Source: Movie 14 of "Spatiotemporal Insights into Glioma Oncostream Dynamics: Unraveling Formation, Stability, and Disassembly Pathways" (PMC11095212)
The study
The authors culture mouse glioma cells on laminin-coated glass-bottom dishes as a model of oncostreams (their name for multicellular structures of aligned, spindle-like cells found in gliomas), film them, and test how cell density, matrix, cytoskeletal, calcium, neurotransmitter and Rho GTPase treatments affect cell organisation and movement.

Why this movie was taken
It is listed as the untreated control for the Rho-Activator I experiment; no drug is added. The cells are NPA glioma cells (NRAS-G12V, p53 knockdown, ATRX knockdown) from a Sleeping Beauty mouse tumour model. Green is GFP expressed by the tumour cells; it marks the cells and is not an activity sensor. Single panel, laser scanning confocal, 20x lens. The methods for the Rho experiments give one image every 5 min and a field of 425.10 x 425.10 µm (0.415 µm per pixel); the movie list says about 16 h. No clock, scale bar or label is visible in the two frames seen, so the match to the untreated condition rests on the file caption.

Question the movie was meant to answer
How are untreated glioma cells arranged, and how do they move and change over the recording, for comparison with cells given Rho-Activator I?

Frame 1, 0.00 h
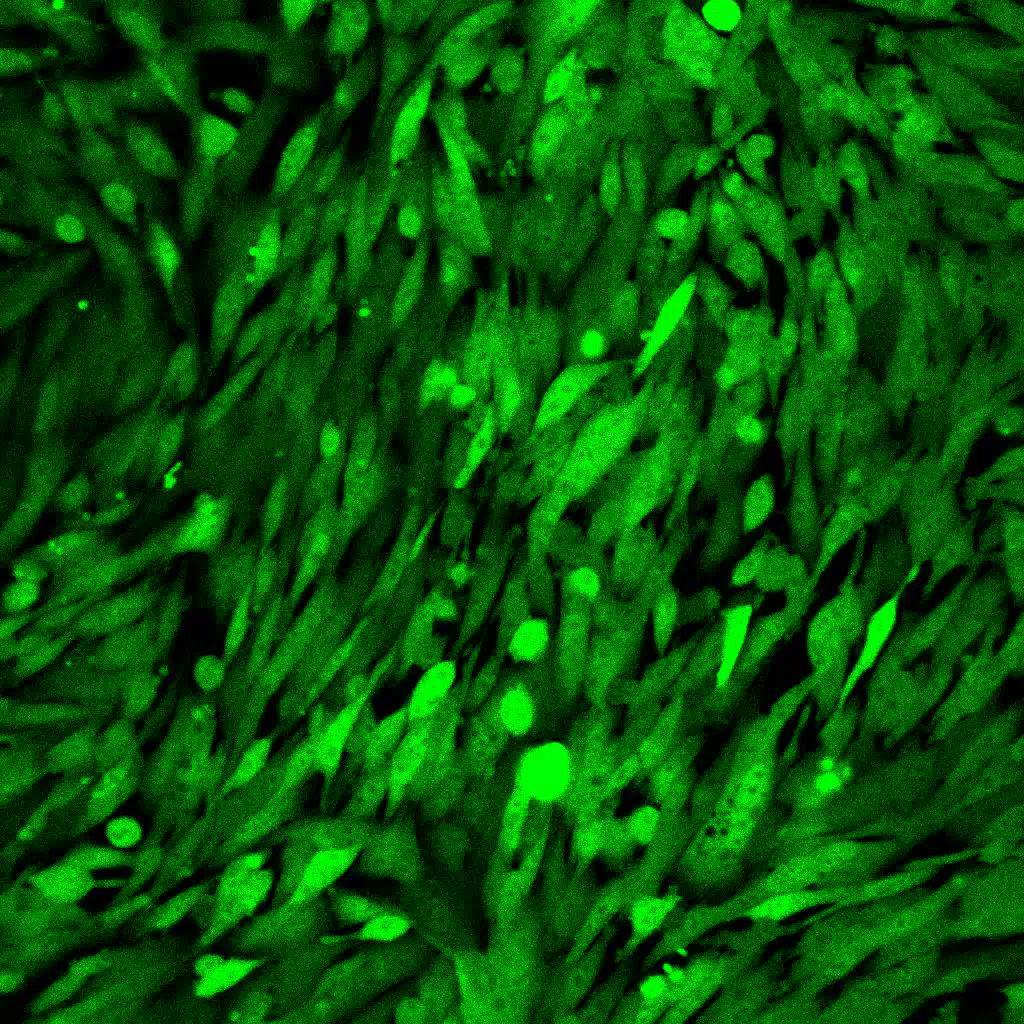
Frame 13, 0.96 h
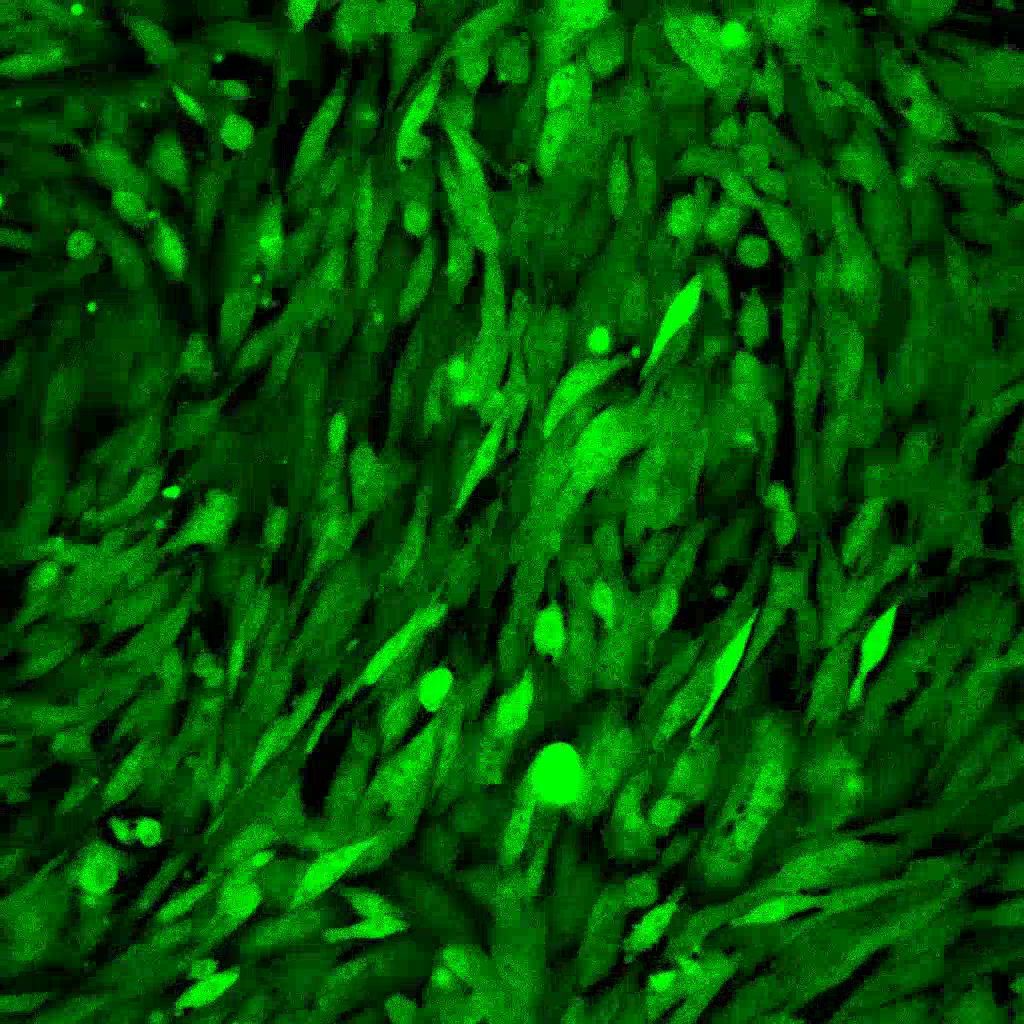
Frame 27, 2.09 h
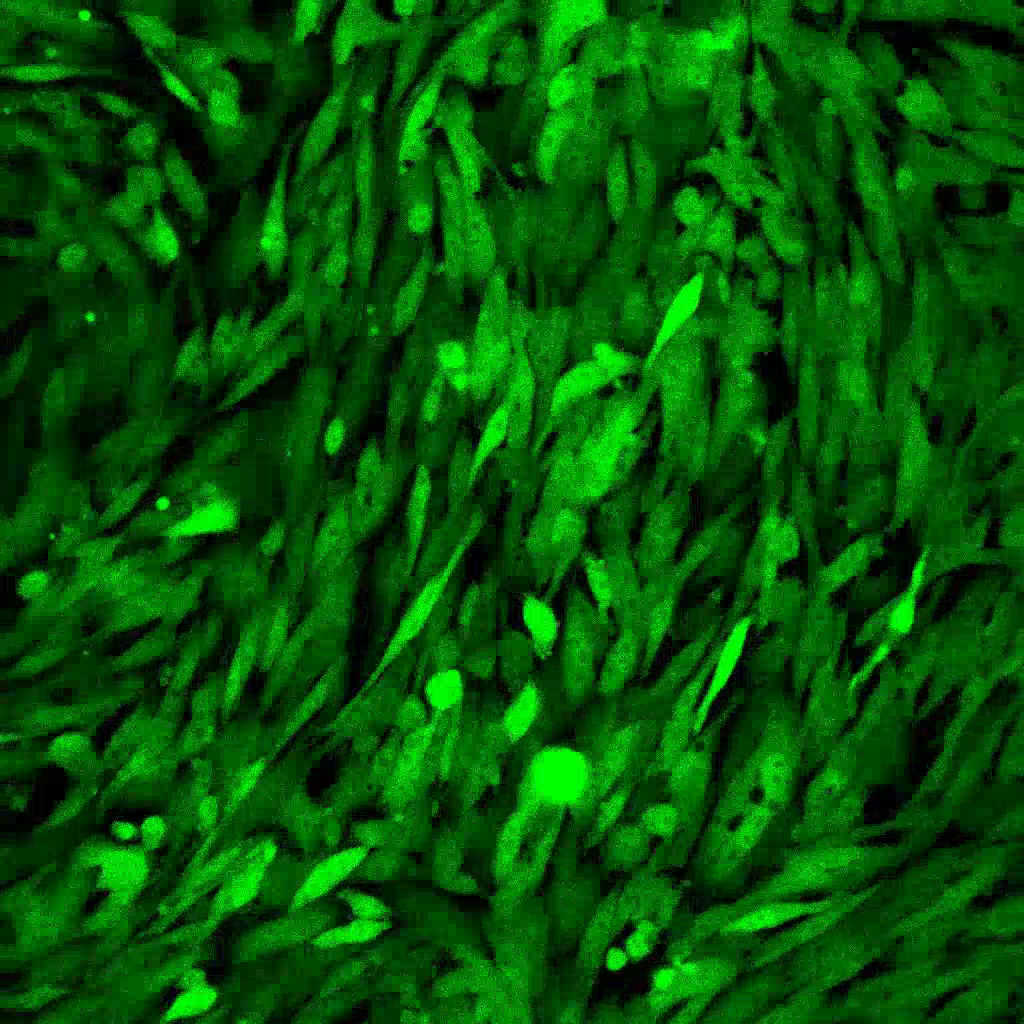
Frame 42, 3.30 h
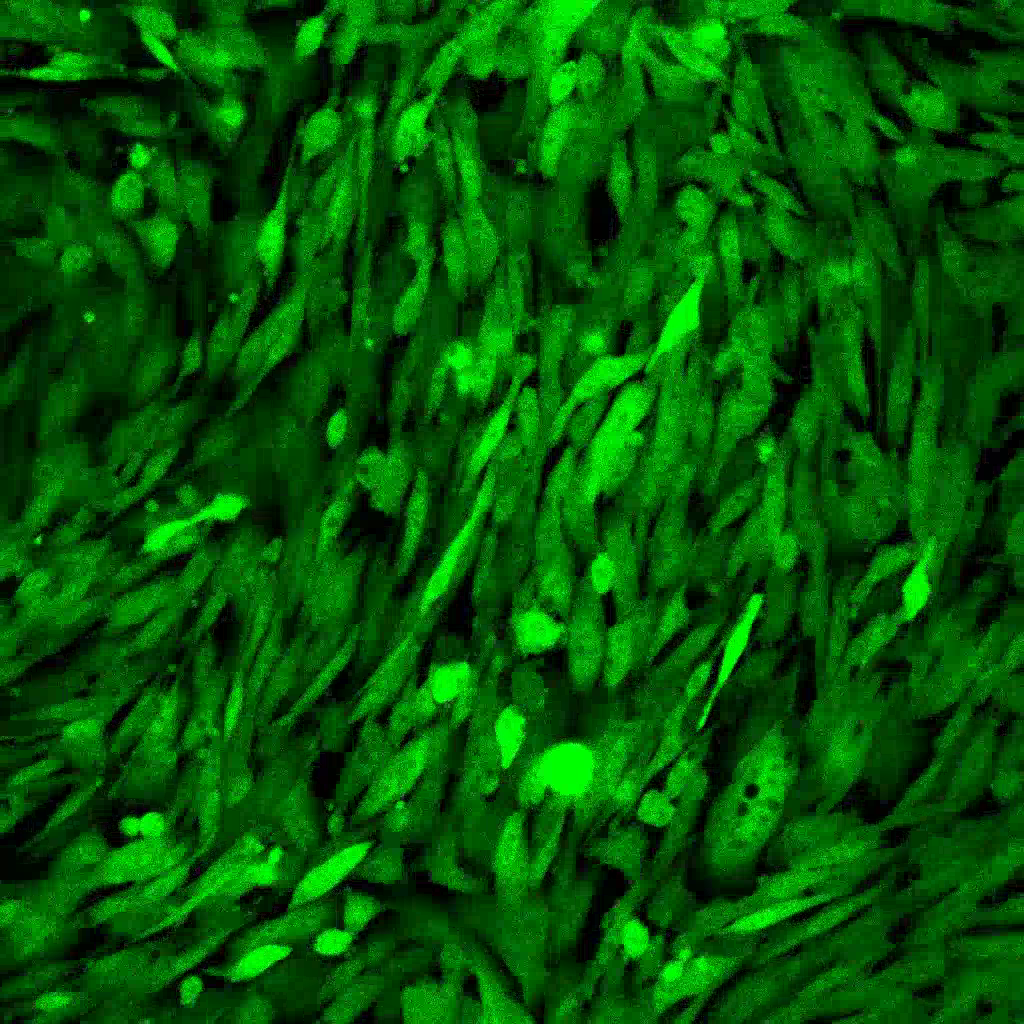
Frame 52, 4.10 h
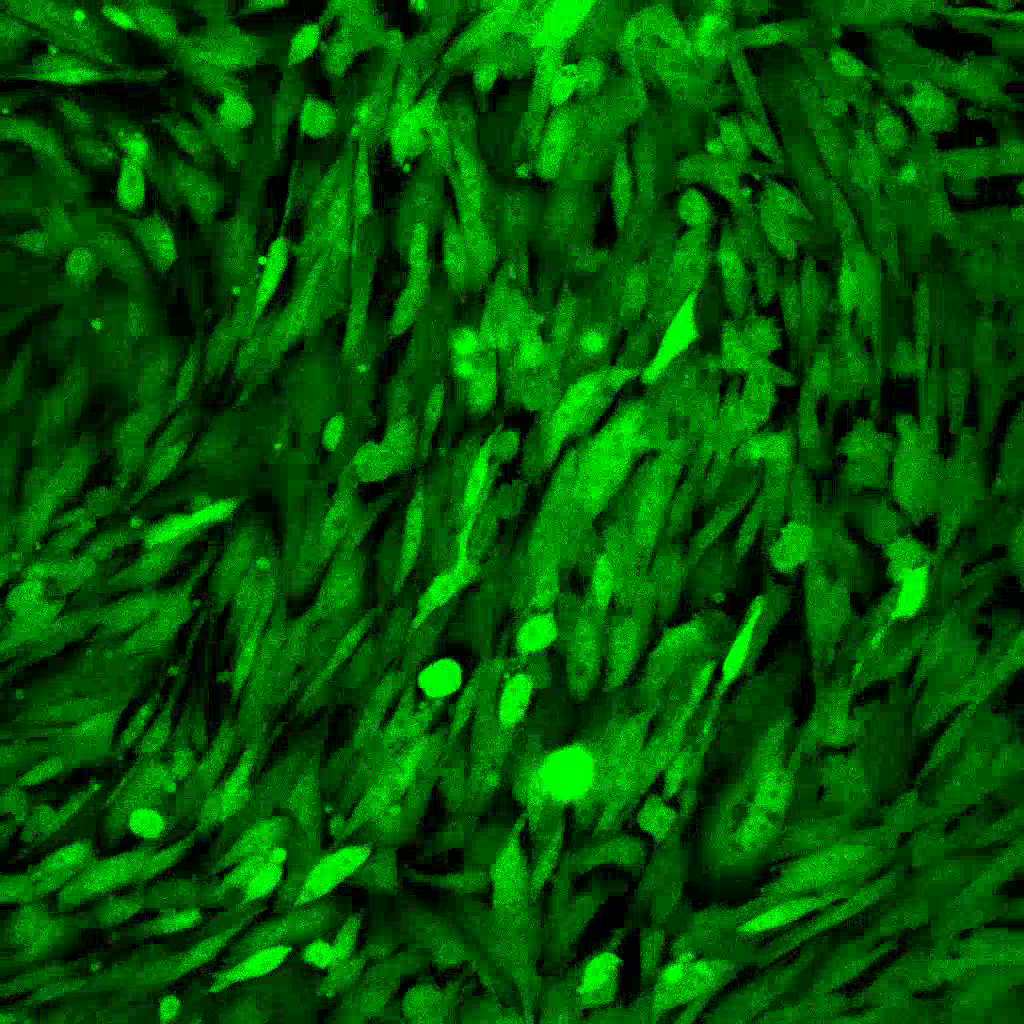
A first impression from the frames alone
Gaps, rounding and debris seem to gather where cell orientations conflict. Seen: the lower-central zone, where steeper and shallower domains meet, repeatedly opens gaps and collects stellate cells and bright debris. The curved upper-left domain carries round doublets, severed remnants and, from about 13 h, a bubble-like cluster in the corner. Established: topological defects concentrate stress, cell loss or gap formation in several nematic cell layers. Inference: orientation defects may set where oncostreams shed cells and break up. The association is by eye and could reflect easier viewing of debris in gaps.

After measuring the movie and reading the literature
Gaps and rounding not clearly tied to misalignment
In one sheet of spindle-shaped brain-tumour cells, 10 of 38 large gaps opened near points where cell directions conflict, but once darker regions are allowed for this is no longer clearly more than chance, and rounded cells and debris show no preference at all.

The test that matters most came out against the claim. Large gaps look enriched near orientation defects (10 of 38 within 50 um, 3.5 expected by area), but against equally bright places 6.5 are expected and p is 0.078. The proximity effect is also not significant above 2000 px2 (4 of 23, 1 of 10 and 2 of 7). Death markers and patterned laminin, needed for cause, are not available.

The first reader saw gaps, rounded cells and debris gathering where differently oriented groups of spindle cells meet. The places are real: a +1/2 defect persists in the upper-left swirl at 33 of 34 sampled times, and a +1/2 / -1/2 pair sits at lower centre for much of the first half. Gap area at lower centre rises from 2% to almost 10% while the field stays near 4-5%. Eight of 38 large gaps fall in the upper-left zone and four at lower centre, about twice the share of area. Since defects exist near the start, they do not merely follow the losses.

But the general association is weak or absent. All gaps together: 16 of 151 near defects, 14.7 expected. Rounded cells: 3 of 22, 2.4 expected; a small effect in 22 cells cannot be excluded. An automatic filter suggested otherwise (p=0.004), but many of its 48 objects were polygonal cells. Debris shows no defect preference and is densest in the initially aligned centre, which loses order late.

Some evidence still favours a weak effect. The ring around a future gap is less aligned (p=0.041). Outside the upper left, 5 of 30 large gaps are near defects against 2.2 brightness-matched (p=0.064), and 9 of 30 against 4.8 at the finer scale (p=0.042). Brightness matching may over-correct if poor packing makes a zone dim. The unmatched test recovers synthetic events when a quarter are placed at defects; the matched one was not so tested.

Of two other movies testable for large gaps, Movie 2 agrees in part (lower alignment in one of two overlapping crops) and Movie 8 disagrees.

I therefore favour dim, loosely packed zones plus chance, with about a one-in-three chance of a weak defect effect on large gaps in this movie. No mechanism was tested. The passages read and Figure S6 of the source paper do not treat defects. PMC12247727 already reports more apoptosis at -1/2 defects and lower density at both signs in glioma cultures, so nothing established here is new.

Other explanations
1) Dim-zone bias and chance clustering (favoured, about 0.6). For: enrichment falls from 3.5 expected to 6.5 expected after brightness matching; it is lost at larger size thresholds; Movie 8 is null. Against: 5 of 30 vs 2.2 (p=0.064) remains outside the upper left, and 9 of 30 vs 4.8 (p=0.042) at the finer scale.
2) Weak packing effect at defects (about 0.35). For: the ring measure, and Movie 2 in part. Against: as above.
3) Roundness filter selecting polygonal cells explains the round-object signal (about 0.85): it vanishes on hand-checking, though only 22 cells remain.
4) Gaps cause the disorder (about 0.1). Against: orientation was measured 0.4-1.5 h earlier with dark pixels masked, and defects exist early.
5) Late deterioration explains the central debris (about 0.6): coherence in the centre falls 0.491 to 0.354, in the field 0.434 to 0.394. Inferred, not tested.

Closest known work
Nearest opened: PMC12247727 (keyword passages), bioRxiv 2025, which calls oncostreams its authors' previous work. Glioma cells in vitro form +1/2 and -1/2 defects that annihilate or persist; caspase-3 apoptosis ~30% higher at -1/2 and ~33% lower at +1/2 heads; cell density 11% and 7% lower. Same: glioma cells in dishes, and defects tied to loss and density. Differs: death marker, comparison of defect and random regions; no gap births seen in the passages read. Nothing established is left as new here.
PMC13469578 (opened, passages): model of hole formation by stress at defects, citing MDCK on soft gels; epithelium and theory, not glioma.
PMC10112887 (abstract only): modelled extrusion at nematic/hexatic defects.
PMC10372565 (abstract only): fibroblasts on imposed +1/-1 defects.
Saw et al. 2017 (seen only as a reference).

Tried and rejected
Checks gave no output (probably timeouts) and were rewritten. First debris detector picked thin cell tips; its replacement is still noisy. Undeduplicated round tracks gave p<0.001 but contained repeats and polygonal cells. The first upper-left exclusion removed events only and was biased; redone with the null also restricted. By sign, large gaps within 120 px: +1/2 p=0.03 and 0.08, -1/2 p=0.03 and 0.009, not brightness-matched; hand-checked round cells null for both signs. My first submission rated the gap effect as more likely than not; the brightness-matched test lowered it.
Not run: patterned laminin, death marker, replicate untreated fields of the same experiment, brightness matching in other movies.

